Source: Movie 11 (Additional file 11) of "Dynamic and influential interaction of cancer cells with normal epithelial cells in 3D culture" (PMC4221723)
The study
The authors grow human breast cancer cells (MDA-MB-231) together with non-cancerous canine kidney epithelial cells (MDCK) in a 3D basement membrane gel (Geltrex). In the gel, MDCK cells form spheres whose basal surface faces outward and is accessible to the cancer cells. Live cells are filmed to study how the two types interact.

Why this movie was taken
It is part of a set examining whether the number and proportion of cancer cells matter for the interaction. The culture was mixed at 5 MDA-MB-231 to 1 MDCK and grown for 11 days; this field has only a few cancer cells at an MDCK sphere. Green is GFP in MDA-MB-231 cells; red is mCherry-CAAX, a membrane-targeted label, in MDCK cells. Single panel, spinning disc confocal, 25 planes 1.55 µm apart (37.2 µm in total), one time point every 5 min. The printed clock (h:min:s) runs from 0:00:00 to 12:55:00. Scale bar 30 µm.

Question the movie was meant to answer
How do a few cancer cells and an epithelial sphere behave over many hours, and does the shape, position or integrity of either change?

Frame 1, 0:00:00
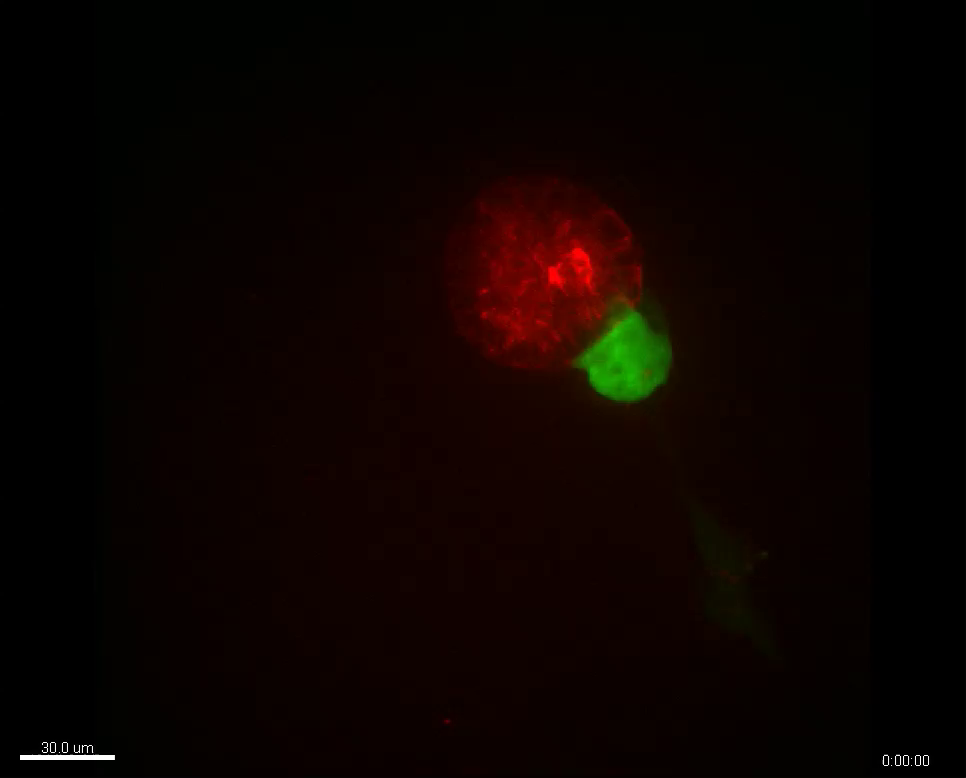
An MDCK sphere is an epithelial monolayer, usually closed around a lumen. Its cells are held together by E-cadherin junctions, with apical membranes facing inward and basal surfaces resting on the laminin-rich gel. MDA-MB-231 cells are mesenchymal-like, express little E-cadherin, and move by protrusion, actomyosin contraction and matrix proteolysis. Because the sphere's basal side faces out, that is the surface they meet first. The experiment asks whether so few cancer cells can deform, move or breach an intact epithelium.

After 11 days together, contact is already established. One strongly GFP-positive cell, or possibly a tight pair, is rounded on its gel side but flattened against the sphere, with a pointed edge along the interface, so it is adhering rather than merely lying nearby. Fainter GFP along the sphere's flank may be a thin extension or another, dimmer cell. A dim, spindle-shaped cell sits apart in the gel, elongated toward the pair as a migrating mesenchymal cell would be.

The sphere, about 60 µm across, keeps a smooth, rounded outline in mCherry-CAAX, with no visible gap. Its bright central membrane is probably apical, around a small lumen, though overlapping membranes could look similar. Nothing yet shows invasion.

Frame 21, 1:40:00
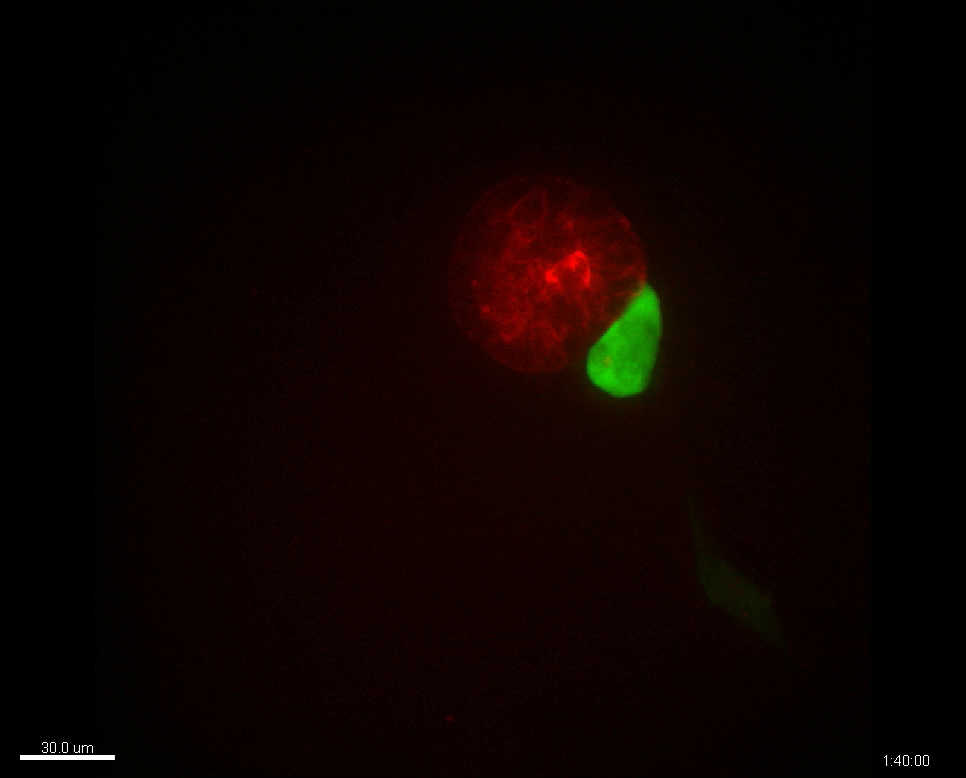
The cancer cells are crawling over the sphere's basal surface and around each other rather than entering it. The fainter GFP on the flank, which I had left open as an extension, is now clearly a second, dimmer cell. Between 0:15 and 0:35 the bright cell spreads from a rounded body into a flat band along the interface, while the dim cell shifts to its gel side. By 1:05 the bright cell has contracted toward the flank, and the dim cell sits where it had been. The bright cell then lengthens back over that place, and the dim cell is no longer distinguishable, probably hidden by overlap.

Such quick exchange suggests labile adhesions, probably integrins gripping basement membrane while protrusion and actomyosin contraction alternate, with weak cancer-cell cohesion letting the pair slip past one another.

The separate spindle cell shortens and re-extends its process toward the pair without net approach. The MDCK sphere keeps its size, rounded outline and central bright membrane, so these movements have not visibly breached it.

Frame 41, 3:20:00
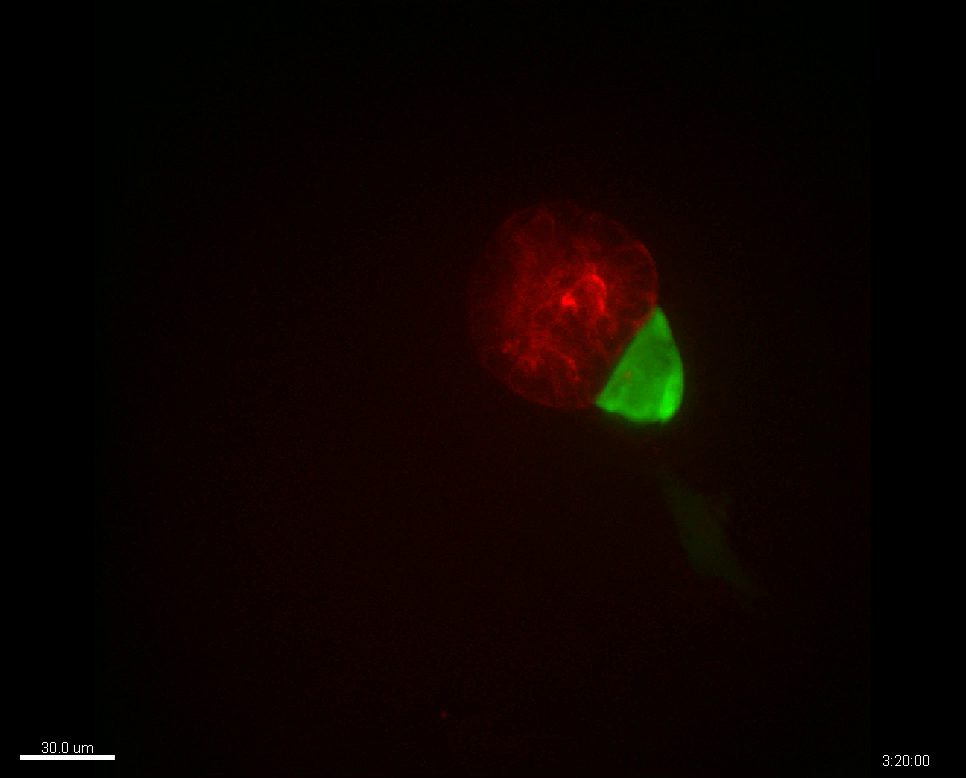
The cancer cells keep trading places at the sphere's edge, while the sphere itself shifts and the solitary cell closes in. The dim cell reappears beyond the bright one by 1:55, confirming that overlap had hidden it. At 2:15 the bright cell extends two arms around it, and by 2:30 these nearly cover it. The dim cell emerges along the outer side at 2:45 and at the gel-side end at 3:05, then is hidden again by 3:20. This looks like one cell spreading over another, not engulfment or fusion.

The bright cell holds a broad, straight contact against the locally flattened sphere, probably through integrin adhesion and tension. The sphere moves about 10 µm toward the cancer-cell side while a distant speck barely moves, arguing against field drift. Meanwhile, the spindle cell advances roughly 20 µm toward the pair. Their convergence may reflect traction through the shared matrix, though direct pulling or sphere motility remains possible. The epithelium keeps its central bright membrane and shows no visible breach.

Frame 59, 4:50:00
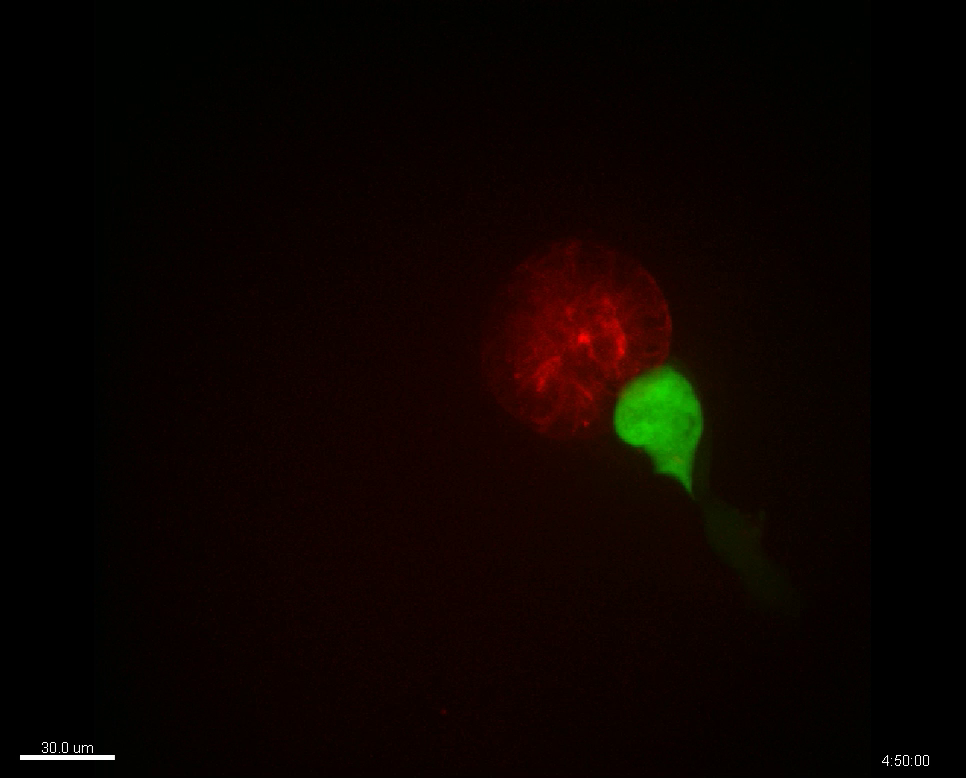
The sphere keeps moving toward its cancer-cell side, another 12 µm or so while the distant speck stays put. The solitary spindle cell no longer approaches: it shortens around 3:50, re-extends, and ends farther away, in the direction the sphere is moving. That weakens my idea of mutual convergence; sphere and cancer cells now look more like a group travelling together. Traction from the attached cells or through the matrix could drive this, but epithelial motility is not excluded.

The dim cell shows at the flank at 3:35, at the opposite end of the contact by 3:50, and along the bright cell's outer side by 4:35, so the pair still circulates. From 4:35 the bright cell sends a tapered process toward the spindle cell, reaching its tip in projection; whether they touch is unclear. Its contact with the sphere shortens and bulges toward the epithelium, suggesting indentation or overlap.

A clearer central mCherry-CAAX ring supports a small lumen, with no visible breach.

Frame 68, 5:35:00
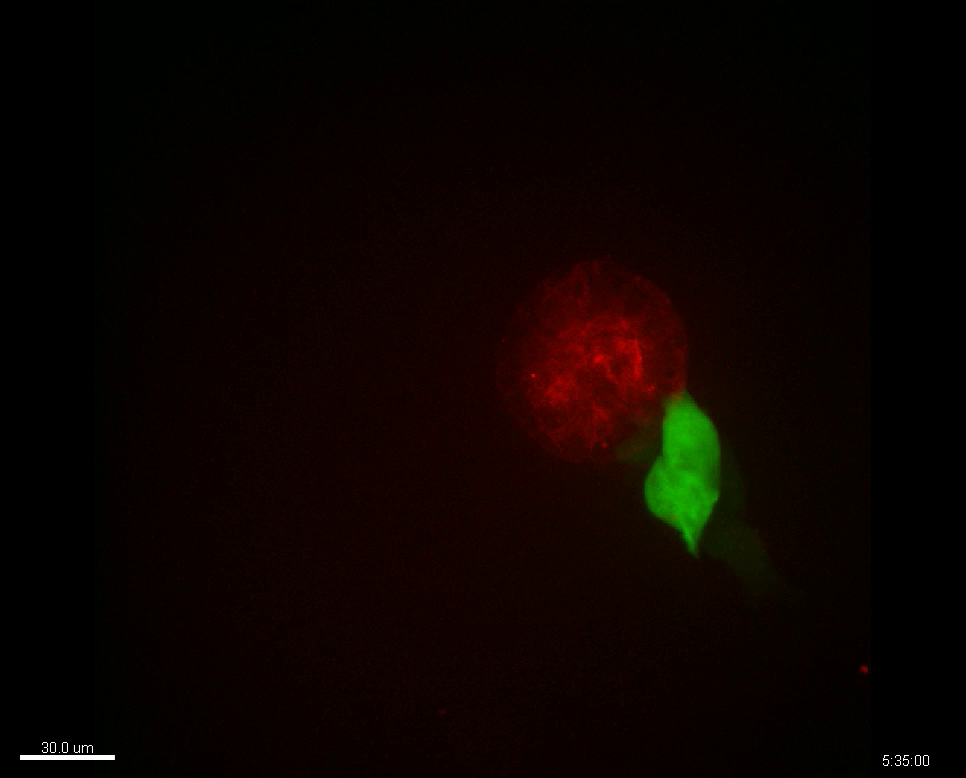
The bright cancer cell now moves ahead of the sphere instead of pressing broadly against it. Its contact narrows to one end at the sphere's flank while its tapered process advances nearly 20 µm, coming to overlap the spindle cell. The spindle cell shortens, then re-extends with little net movement, so my idea of a group travelling together holds less well here.

At 5:00-5:10 the dim cell shows between two short prongs of the bright cell. By 5:20 the bright cell has spread over that place, and dim GFP appears at the opposite end of the contact, where it remains. More dim signal along the outer side suggests a cell stretched behind the bright one, though a further cell is possible. The bright cell's notch at 5:30 may mark where it squeezes past.

The sphere follows about 8 µm, which fits traction through its remaining contacts without proving it. The earlier bulge leaves no lasting dent or visible breach.

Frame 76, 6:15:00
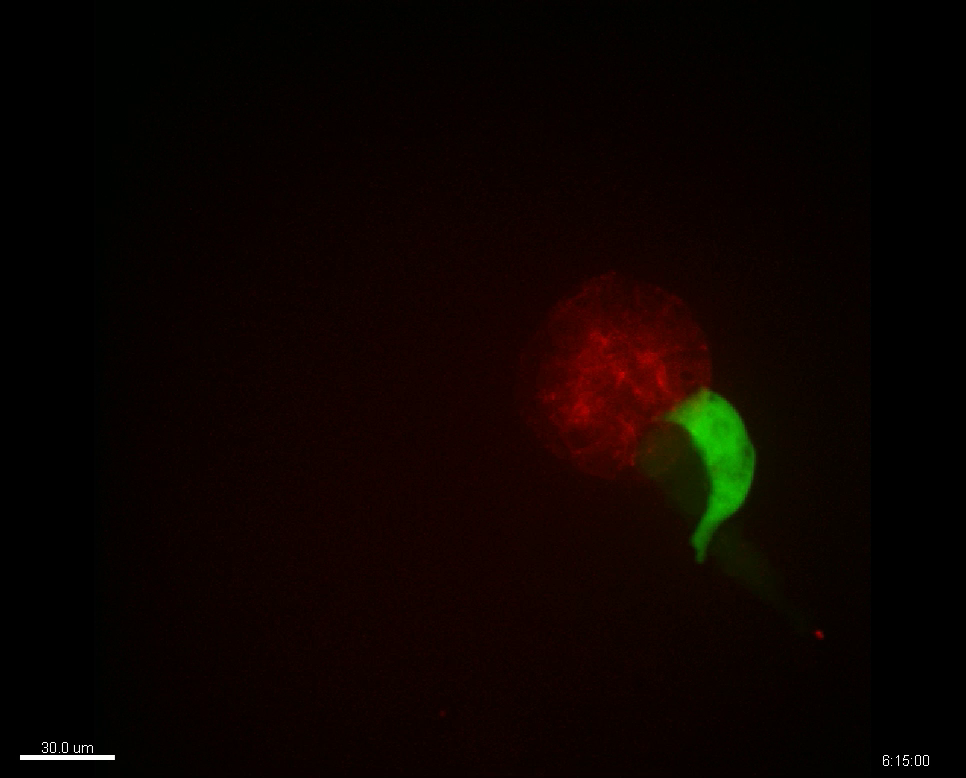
The cancer cells and sphere now look linked in a contractile system. The sphere advances another 8 µm or so, while a small mCherry-positive particle beyond the spindle cell travels about 18 µm the opposite way, toward that cell's tip; another speck elsewhere stays put, arguing against drift. This revives the convergence idea I had weakened: the cells may be reeling in matrix from both sides by actomyosin traction, although a process attached to the particle could also retrieve it. The spindle cell thins and reaches the particle in projection by 6:15.

The bright cell broadens its hold on the flank by 5:55, withdraws its tapered process, then bends into a crescent and re-extends it. The dim cell fills the concavity, its rounded end overlapping the sphere's edge, so they now sit side by side. Dim GFP continues in line toward the spindle cell, so these could be in contact or even one long cell.

The epithelium stays rounded; the overlap alone does not show entry.

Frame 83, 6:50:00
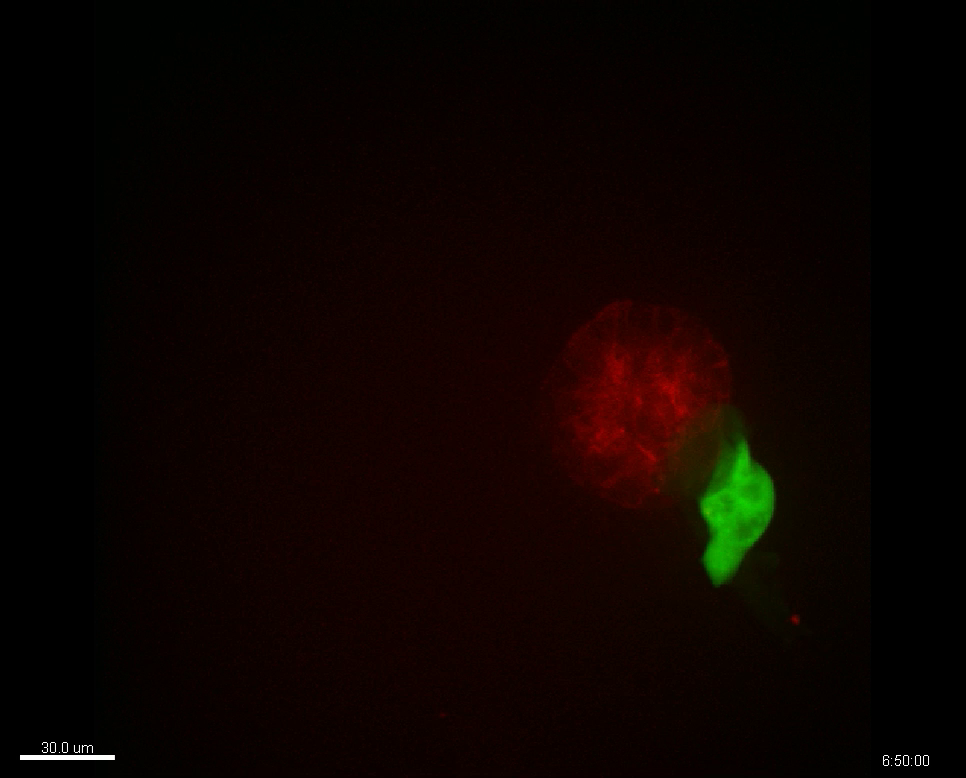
The sphere and the mCherry-positive particle draw together, then stall, as a cycle of contraction and relaxation would predict. The sphere advances about 11 µm, almost all by 6:40, while the particle comes in about 10 µm by 6:30 and then slips back roughly 3 µm. The separate speck stays put, so this supports traction through matrix or cell processes, though the particle alone cannot tell which.

The stall coincides with the bright cell losing its broad grip on the epithelium. Its flank end narrows from 6:20, pulls away by about 6:40 and remains as a tapered tail over the dim cell, while its body rounds up and its leading end broadens. This resembles rear retraction, probably by actomyosin contraction and adhesion release. The dim cell spreads along the flank into the vacated place, so it now probably provides the main contact and may carry the pull. The faint spindle cell still reaches the particle. The epithelium stays rounded, with no visible breach.

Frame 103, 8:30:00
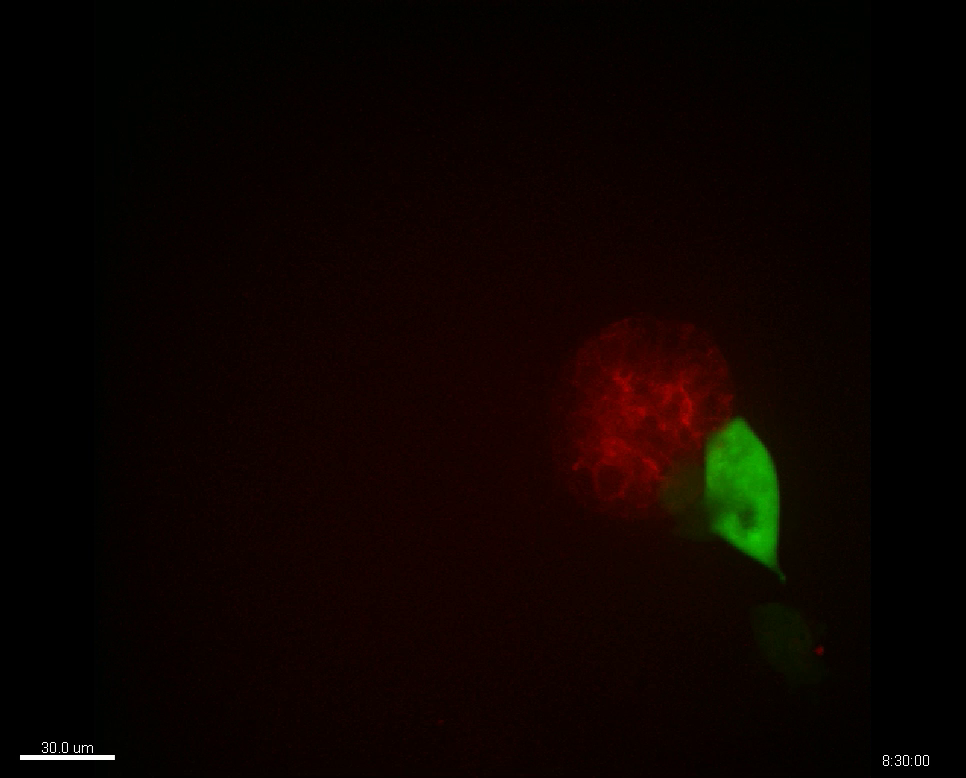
The cancer cells restore their grip on the epithelium, but the convergence ends. By 7:05 the bright cell rounds up and puts a new foot on the sphere, broad by 7:25. By 7:40 it is a stout column overlapping the sphere's edge, then it slides along the flank into a tapered shape. The dim cell switches to its other side, showing a pointed protrusion at 7:55. My suggestion that the dim cell carried the main contact held only briefly.

Despite this grip, the sphere moves only a few micrometres, so contact alone does not produce advance. From 7:25 the mCherry-positive particle moves about 12 µm outward alongside the spindle cell, favouring attachment to that cell over passive transport by matrix. By 8:30 the spindle cell is compact and visibly separated from the bright cell's thin tip, consistent with released adhesion.

A membrane ring about 10 µm wide, clear in the epithelium from 7:40, could be a rounded MDCK cell, a second lumen or a cell outline newly in view. The sphere's outline stays smooth, with no visible breach.

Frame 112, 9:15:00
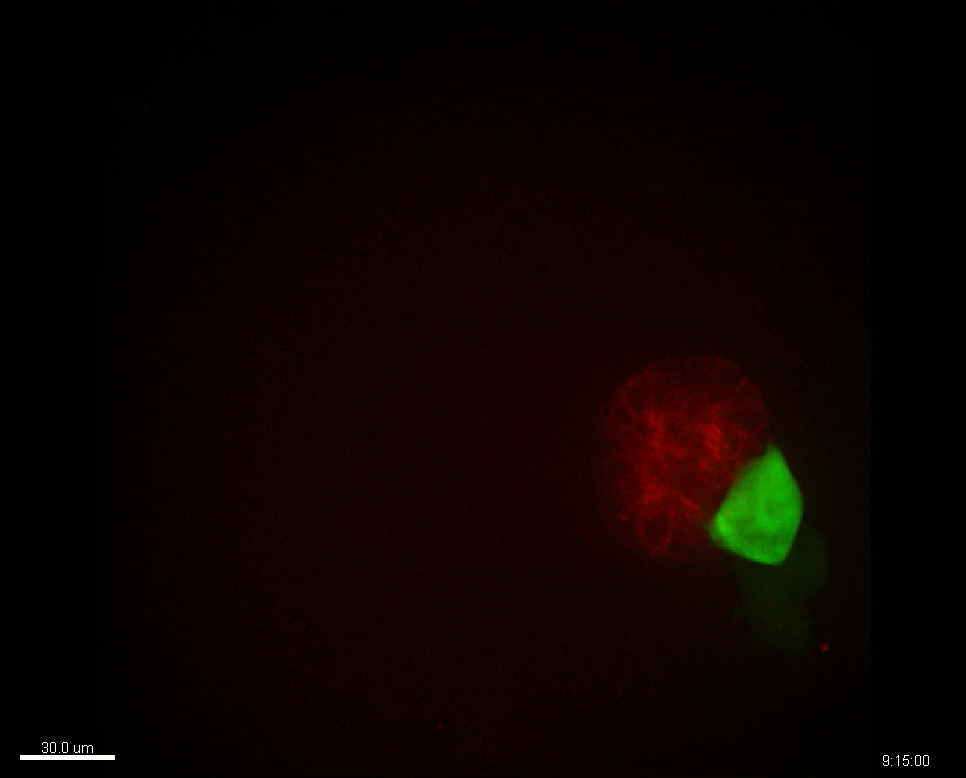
The sphere is advancing again, now that the bright cancer cell has a wide grip on it and is linked, at least in projection, to the spindle cell. The spindle cell extends a process toward the pair from 8:40 and reaches the bright cell by about 8:50. Meanwhile the bright cell sends a thin arm across the dim cell, which broadens into a wedge against the epithelium. By 9:00 its far tip has retracted and its body is compact along a straight contact.

The sphere moves about 17 µm in all, fastest between 8:45 and 9:00, while the mCherry-positive particle and distant speck barely move. Advance resuming with both grip and link fits actomyosin pulling against an anchored partner, though timing alone cannot prove it.

A rounded dim profile appears on the gel side by 9:00, probably the dim cell displaced, and merges in projection with the spindle cell. The ring in the epithelium persists but narrows, which weakens the rounded-cell reading. No breach is visible.

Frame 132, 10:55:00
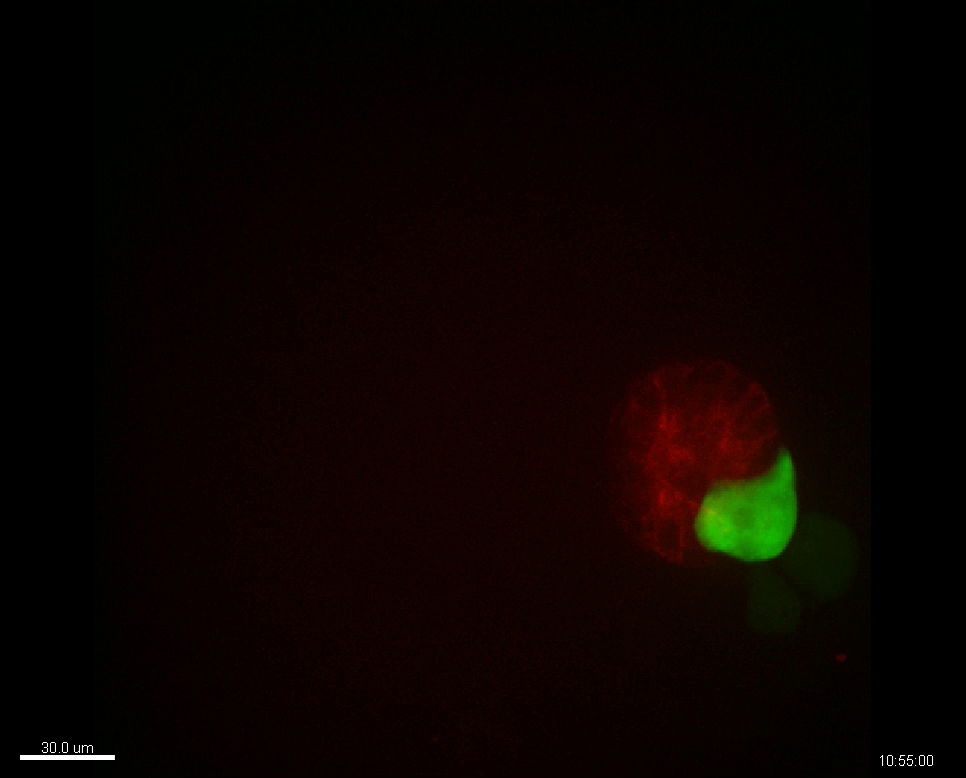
The advance stalls although the bright cancer cell grips the epithelium more widely, so grip alone is not enough. From 9:15 it pushes a blunt lobe along the sphere, while its other end narrows into a tapered horn still on the flank by 9:50. It then holds this curved, cupping contact for about an hour, far longer than its earlier holds. The lobe overlaps mCherry-CAAX membranes, so it either lies over the basal surface or indents it; projection cannot show whether it has entered. The sphere shifts only about 4 µm, hardly beyond field wobble.

The dim cells part: one rounds up beside the bright cell, while the spindle cell lengthens until about 10:05, then shortens. Their clear outlines confirm three bodies, ruling out the "one long cell" I suggested at 6:15. Lost tension between these partners could explain the stall. The mCherry-positive particle moves outward about 7 µm by 9:55, close to the spindle cell's advancing tip, but returns only about 3 µm as that tip retracts roughly 10 µm. Any attachment is therefore loose, or was released; elastic matrix recoil could also bring the particle back. The sphere's outer outline away from the contact stays smooth.

